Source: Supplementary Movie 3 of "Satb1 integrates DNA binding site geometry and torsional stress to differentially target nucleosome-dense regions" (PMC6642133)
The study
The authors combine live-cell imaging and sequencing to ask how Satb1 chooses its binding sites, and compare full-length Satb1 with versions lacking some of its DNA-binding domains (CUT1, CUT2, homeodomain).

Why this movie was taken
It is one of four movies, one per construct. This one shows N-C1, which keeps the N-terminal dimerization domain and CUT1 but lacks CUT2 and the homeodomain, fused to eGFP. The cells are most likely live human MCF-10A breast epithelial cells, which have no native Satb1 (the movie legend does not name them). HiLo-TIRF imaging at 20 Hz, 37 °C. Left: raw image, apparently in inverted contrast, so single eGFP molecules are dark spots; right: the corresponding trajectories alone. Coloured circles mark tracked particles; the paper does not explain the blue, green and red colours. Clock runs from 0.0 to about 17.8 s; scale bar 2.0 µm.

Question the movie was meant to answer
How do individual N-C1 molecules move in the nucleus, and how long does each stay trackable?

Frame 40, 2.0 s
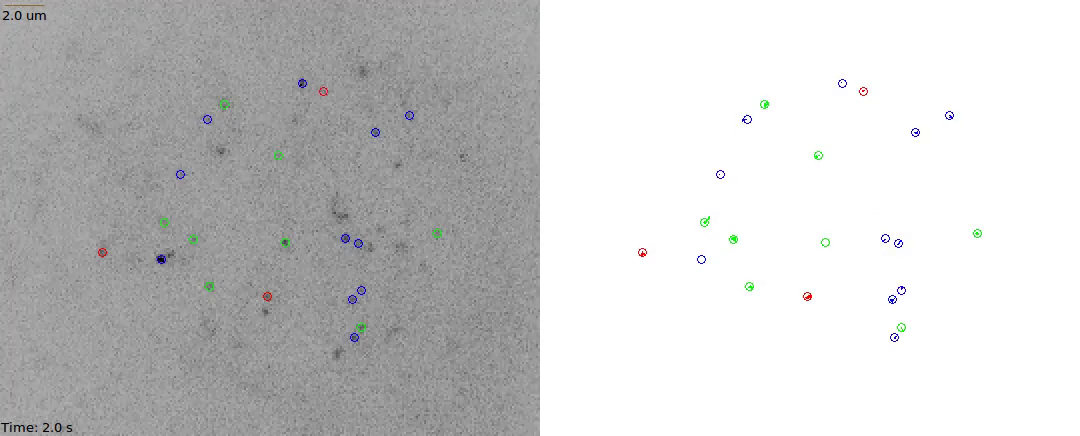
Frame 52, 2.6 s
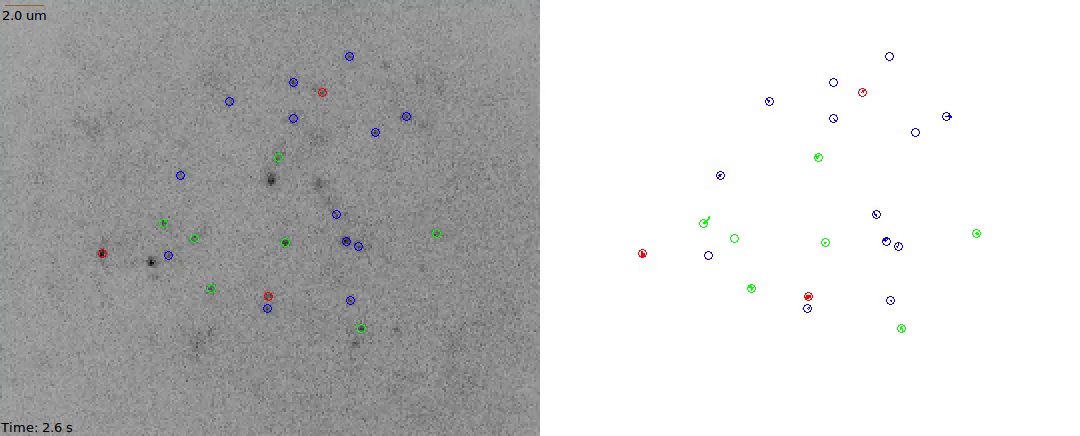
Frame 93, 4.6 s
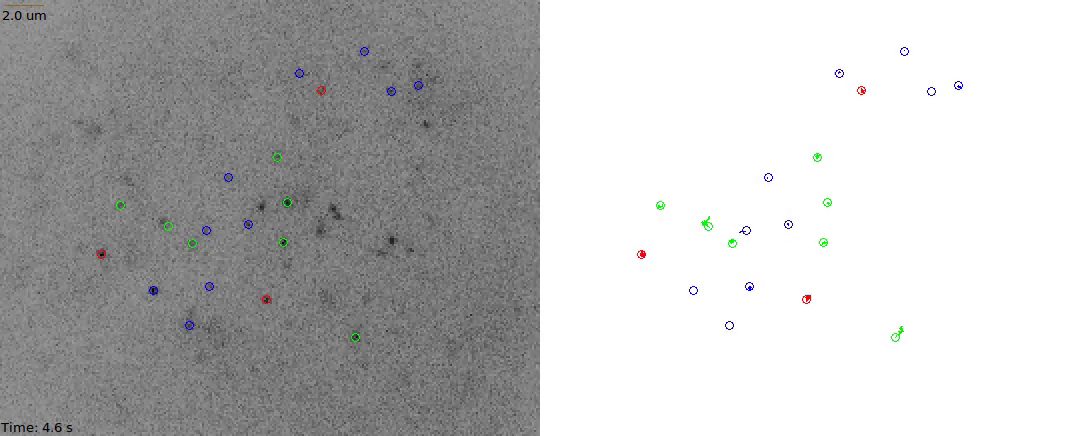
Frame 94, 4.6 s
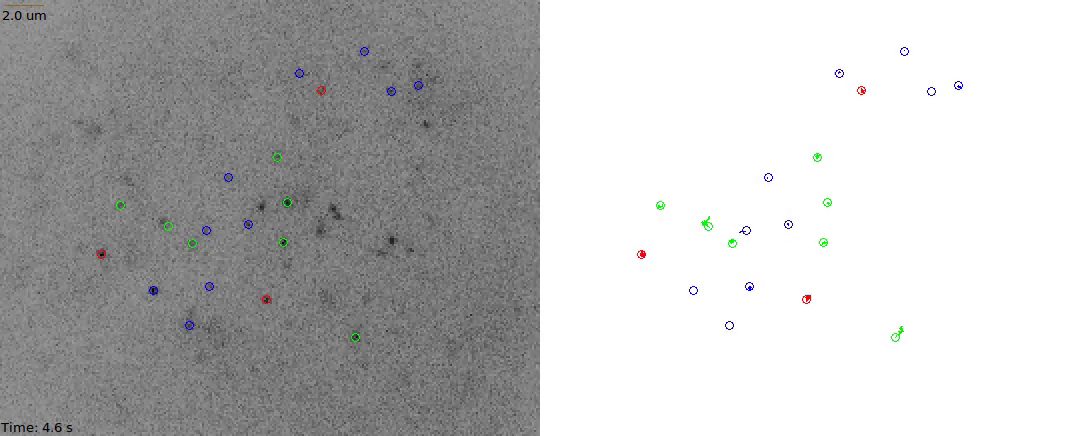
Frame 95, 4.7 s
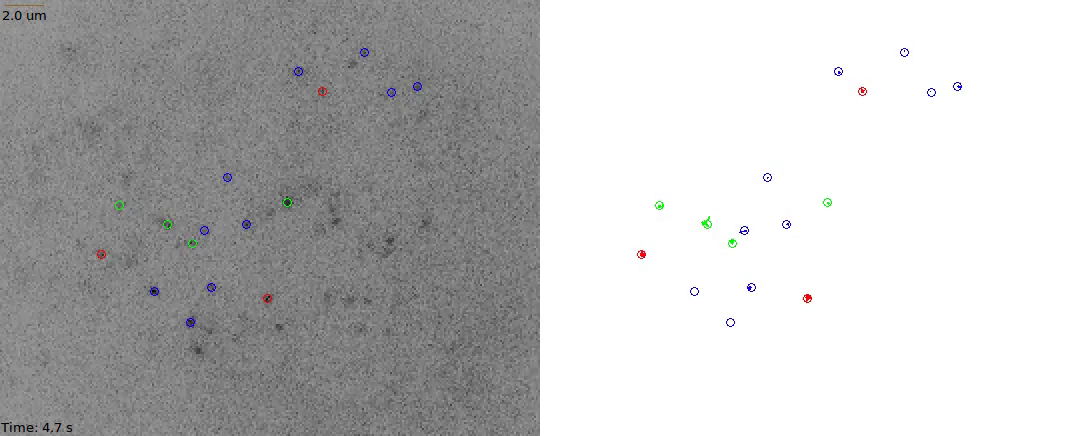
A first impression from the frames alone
Two of the seven longest N-C1 tracks occupy essentially the same nuclear site, about 4 s apart. Seen: a red-marked, nearly stationary track sits here from 2.0 s to about 6.2 s. A second red-marked track starts at about 9.9 s at the same place, within about 0.1-0.2 µm, and lasts to 14.8 s. A brief blue track is there again at 15.7-16.2 s, after a leftward drift of a few tenths of a µm. Compact untracked light is also at or near the site at 8.1 s and at 9.4-9.8 s. The notes treated the two long tracks as unrelated. Inference: with only seven tracks over 4 s spread across a nucleus of roughly 17 µm, two on one spot is unlikely if holds fall at random. This could be a favoured chromatin site that N-C1 rebinds, a small N-terminal assembly whose eGFPs light up in turn, or one molecule with a long dark state held for about 14 s. Each of these changes what the track lifetimes mean.

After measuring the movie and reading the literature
Two long holds at one nuclear spot
In one nucleus, a shortened Satb1 protein was held at a spot for over 4 seconds, the spot fell to near background for about 1.5 seconds, moving molecules appeared there, and a second hold of about 5 seconds began 0.13 micrometres away; this resembles the repeated-binding hotspots the paper describes for full-length Satb1, but one such pair cannot prove it.

Molecule identity could not be tested, the N movie failed as a control, and the N-C1 site-reuse test is inconclusive. The coincidence itself is real, as 1 of 21 pairs of long tracks in one nucleus.

Near the top of the nucleus an N-C1 spot is held from 1.7 to 6.0 s and another from 9.9 to 14.8 s. The end of the first and the start of the second are 0.13 µm apart, with or without rough drift correction. The authors' circles do not create the signal. After 16.2 s there is no sustained light there.

Between the holds, from about 6.1 to 7.4 s, average light at the place is not distinguishable from other nuclear positions, although single frames at 6.8 and 7.1 s show faint light on the site. A compact moving spot then enters at 7.5-7.6 s and stays nearby until about 8.3 s. Diffuse light follows, and by 9.4-9.6 s a compact spot sits on the site and becomes the second hold. Movement before capture fits rebinding better than one anchored fluorophore that went dark. It does not prove it, because a passing molecule near a dimmed one would look the same. The short blue track at 15.6-16.2 s follows the drift of the second hold and is probably that hold continued.

Statistics are mixed. The pair has P about 0.025 but was chosen after the fact. Over all N-C1 tracks with gaps of at least 1 s, reuse exceeds 0.5 µm-jittered positions within 0.15 µm (15 against 5.9, P=0.002), but not clearly within 0.25 µm (23 against 16.1, P=0.09), 0.35 µm (P=0.11) or 0.5 µm (P=0.11), and there is no excess at gaps of 4-16 s. No second long-track pair appears in 3 other movies. FL and ΔHD show mild reuse excesses; the N excess comes from two recurrent spots. Gaps of 0.5-1 s are over-represented, so some tracks are probably fragments of longer holds, with the caveat that my relinking is imperfect.

The paper already describes hotspots with repeated arrival, capture and departure for full-length or native Satb1 (Fig. 1f-i), and CREB was reported to bind repeatedly at restricted places. Fig. 7 gives N-C1 only as lifetimes and counts. What is left is a possible N-C1 example. Its cause, and any role of CUT1, is untested. Pooling the authors' 23 N-C1 cells would be the decisive next step.

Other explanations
1) Chance neighbours in a dense region, about 22%. For: most N-C1 tests at 0.5 µm jitter are not significant; the pair was picked afterwards; about 0.07 red coincidences are expected over the N-C1, FL and ΔHD movies together and 1 was found. Against: 0.13 µm distance, busiest place in the movie.
2) One held eGFP or dimer going dark or dim, about 17%. For: faint light at the site at 6.8 and 7.1 s; gaps of 0.5-1 s are over-represented (N-C1 9 against 1.7; FL 13 against 2.7), so blinking or missed detection probably splits tracks; seconds-long dark cycles exist in other fluorophores (PMC7536177). Against: the spots at 7.5-8.8 s move; but a passer-by plus a dark held emitter would look the same.
3) Small N-terminal assembly lighting in turn, about 7%. Not tested by brightness. Against: little light at 6.1-7.4 s and none sustained after 16.2 s.
4) Fixed speck, about 4%. For: the N movie has recurrent fixed spots. Against: dark for the last 24 s. The site's roughly 8 px shift from 2 to 16 s is only weak evidence, since the ensemble drift is about half of it.

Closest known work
Nearest: PMC6642133 (the source, opened): same protein, microscope and phenomenon for full-length/native Satb1; left as new is only an apparent example with N-C1, 1 pair in 1 nucleus. Nearest outside paper: PMC4454023 (opened by passages): CREB spots with residence >1 s 'appeared repeatedly at highly restricted locations', read as repeated binding; 22 cells, another factor. PMC4381973 (opened by passages): Sox2 stable-binding clusters, with blinking considered. PMC7536177 (opened by passages): blinking over seconds makes false clusters; other fluorophores. PMC4095940 (search listing only, a check, not opened): P-TEFb as a local explorer.

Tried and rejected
- Ring overlay as the source of signal: rejected.
- Drift merging different sites: not supported; distance about 0.13 µm with or without a noisy correction.
- Continuous strong light at the site: rejected for 6.1-7.4 s; faint intermittent light is not excluded.
- Blue track as a third visit: more simply hold B after brief gaps.
- N movie as a negative control: failed, its reuse comes from two recurrent spots.
- Reuse declining with gap as proof of rebinding: not obtained. Clear only at 0.5-1 s, P=0.08-0.09 at 1-4 s, absent at 4-16 s, P=0.05 at 16-40 s.
- Brightness steps: not attempted; the grey scale changes every frame and circles cover the spots.
- Limits of my relinking: some blue tracks came out up to 4.2 s and some green under 1 s, although the classes are 0.5-1 and 1-4 s, so a few tracks are merged or split; merged or oversized circles were dropped. Short-gap counts in particular may be affected. I did not check whether FL and ΔHD recurrent places lie inside the nucleus; some FL ones are near the crop edge.

